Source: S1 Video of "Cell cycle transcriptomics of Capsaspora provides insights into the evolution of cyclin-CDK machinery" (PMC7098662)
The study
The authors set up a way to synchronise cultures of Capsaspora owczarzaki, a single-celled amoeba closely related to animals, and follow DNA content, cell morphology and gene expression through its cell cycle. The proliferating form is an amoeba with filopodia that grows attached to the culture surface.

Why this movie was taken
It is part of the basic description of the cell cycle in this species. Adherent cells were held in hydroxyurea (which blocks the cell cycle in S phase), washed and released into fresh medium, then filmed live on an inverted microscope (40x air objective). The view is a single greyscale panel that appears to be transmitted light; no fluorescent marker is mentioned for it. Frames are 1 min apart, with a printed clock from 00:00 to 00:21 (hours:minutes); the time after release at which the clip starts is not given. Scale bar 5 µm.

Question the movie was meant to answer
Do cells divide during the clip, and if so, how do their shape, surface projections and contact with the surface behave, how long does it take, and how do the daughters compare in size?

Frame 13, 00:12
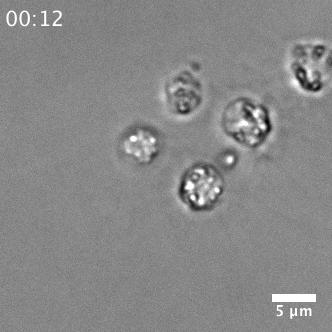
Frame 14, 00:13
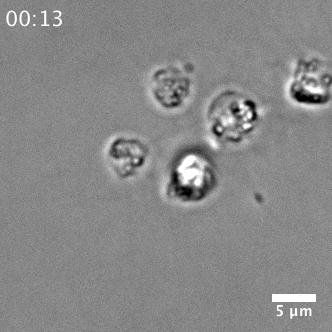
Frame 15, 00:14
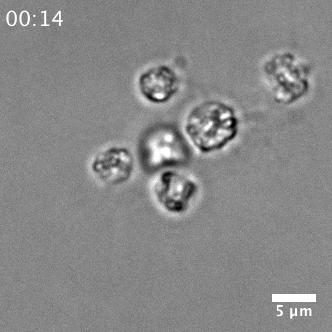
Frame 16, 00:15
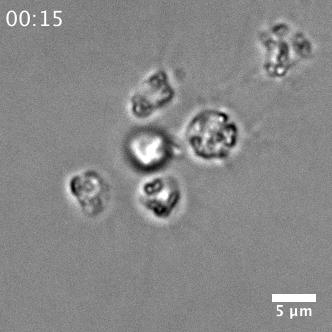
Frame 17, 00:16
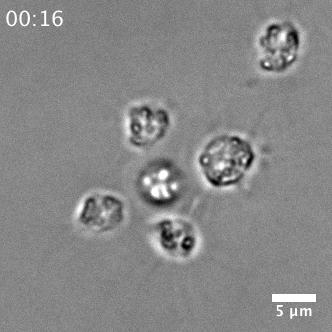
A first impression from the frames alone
A newborn daughter stays strongly out of plane for about three minutes, then settles; the first division shows a milder version. Seen: the lower mother becomes half bright and blurred, half dark and granular at 00:13. At 00:14 a strongly defocused body lies against a sharp one. It stays defocused through 00:16 and is in plane at 00:17. In the first division one daughter has a bright core and dark rim at 00:11-00:12. Inference: division axes may tilt out of the surface plane, or one daughter may lift when filopodial support is reduced. With only two events, and a floating cell landing not fully excluded for the second, this is suggestive.

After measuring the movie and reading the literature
One newborn amoeba goes out of focus briefly
In one of the two divisions filmed in this Capsaspora movie, one of the two offspring was out of focus for about four frames, probably sitting above its twin, before coming level.

What cannot be tested comes first. The movie has no z-stack, no spindle marker, one frame per minute and no companion movie, so height, division angle and cause are untested. The evidence is 1 of 2 divisions, or 1 of 4 newborn cells.

Capsaspora amoebae round up before dividing and, the paper says, detach slightly from the plate. In the second division of this clip a bright, blurred body appears at 00:13 inside the outline of the rounded mother, beside a dark granular part. It stays bright through 00:16 and is an ordinary sharp cell at 00:17. An unguided search picks this body in frames 14-17 at 80-104 grey levels; other frames peak at 42-79. Fine detail is lost in two of those four frames, while its sister and the undivided cell stay sharp. A focus slip of the whole image is excluded.

Is it a sister or a floating cell that landed? Compared in the spread state, the granular partner measures 33 um2 where the mother measured 55, the undivided neighbour 49, and the first division's daughters 33 and 34; the bright cell ends at 26. That points to sisters. Two results weaken it. The mother had already shrunk to 35 by rounding, so area shows no step at division, and the search for an approaching blurred shadow is inconclusive, since background scatter near the mother is only modestly below that at known ghosts. I put sisterhood at about 90%.

That the bright daughter lies above its twin is inference from its defocused look. A round cell acting as a lens could give part of it: the mother's core was already bright one frame earlier, and detail is normal in frames 14 and 17. Tilted division, lift after splitting, and a push from the crowded neighbour remain open.

The milder first-division version is not supported: that daughter keeps its detail and its contrast lies within the undivided cell's range.

The passages read in the source paper do not describe this. Fig 2A uses this clip, marks only the first division and stops one frame earlier. Earlier confocal work shows the Capsaspora body held off the surface by filopodia, which leaves room for tilt. The nearest known result is in HeLa cells, where spindles tilt 5-10 degrees, more on stickier surfaces; this does not favour simple loss of support. What remains new is one likely example in Capsaspora. Fast z-stacks of tens of divisions, with untreated cells, would decide how common it is.

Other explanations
1) A suspended cell lands as the lower cell only changes shape (about 8%). For: suspended blurred objects exist (ghosts in frames 8 and 18); the lower cell's area has no step at division (35.2 to 32.2); a small bright blob lies near it in frames 12-15. Against: that blob is a separate small object still seen next to the middle cell in frame 14; the lower cell never regains its 55 um2 when spread, and the newcomer would have to be newborn-sized. The search for an approaching ghost is NOT decisive: local background scatter near the lower cell in frames 9-13 is 1.8-2.3 against 2.8-2.9 at the known ghosts, with overlapping extremes, and a cell high above would be invisible.
2) Global focus drift or jump (<2%). Neighbours are sharp in the same frames.
3) In-plane lens effect of a compact round cell (about 10%). For: the mother in frame 13 already has core +35; frame 1 shows a bright core in a sharp cell; fine detail is normal in frames 14 and 17. Against: blurred rim, detail loss in frames 15-16, and 0 of 2 first-division daughters of like age do this.
4) Push by crowding against the middle cell (contributor, about 20%). For: in frame 15 the body is wedged with flattened faces. Against: already bright in frame 14, before clear contact.
5) Hydroxyurea effect: untestable here.

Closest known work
Nearest, opened: PMC4949487. HeLa anaphase spindles tilt 9.7 +/- 3.6 degrees on high fibronectin and 5.5 +/- 2.4 on low, and one daughter is shorter. Same: sisters at unequal height or attachment in adherent cells. Differs: measured in 3D, animal cells, small angles, tilt rises with adhesion (against the first reader's low-support idea). What is left as new: only a single likely example in Capsaspora, with one daughter out of focus for about 4 min.
PMC7098662 (opened): this clip; slight detachment of rounding mothers, not of one daughter. PMC6001378 (opened): Capsaspora body held off the substrate by filopodia; passages read do not treat division. PMC5735089 (opened, passages): Dictyostelium rounds and needs attachment for abscission; no raised daughter in the passages read. PMC12422584 (opened, passages): Capsaspora motility, nothing relevant found. PMC4323648, PMC7758162 (abstracts only): spindle alignment to the substratum depends on ILK/integrin and on IP3-receptor calcium release. Searches in checks gave no report of a raised daughter in Capsaspora, judged from titles and abstract openings.

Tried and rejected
Global focus slip: rejected. Repeated frames: rejected. 'Milder' first-division version: not distinguishable from the undivided cell. My own first argument that the lower cell lost half its area in one minute: withdrawn, because rounding had already taken it from 55 to 35 um2 before division; only the like-for-like spread comparison stands. Ghost search for an incoming cell: inconclusive. Fine-detail score alone does not identify defocus. Simple threshold areas merge the touching cells in frames 15-17, so the watershed version was used. Height sign and tilt angle could not be calibrated.

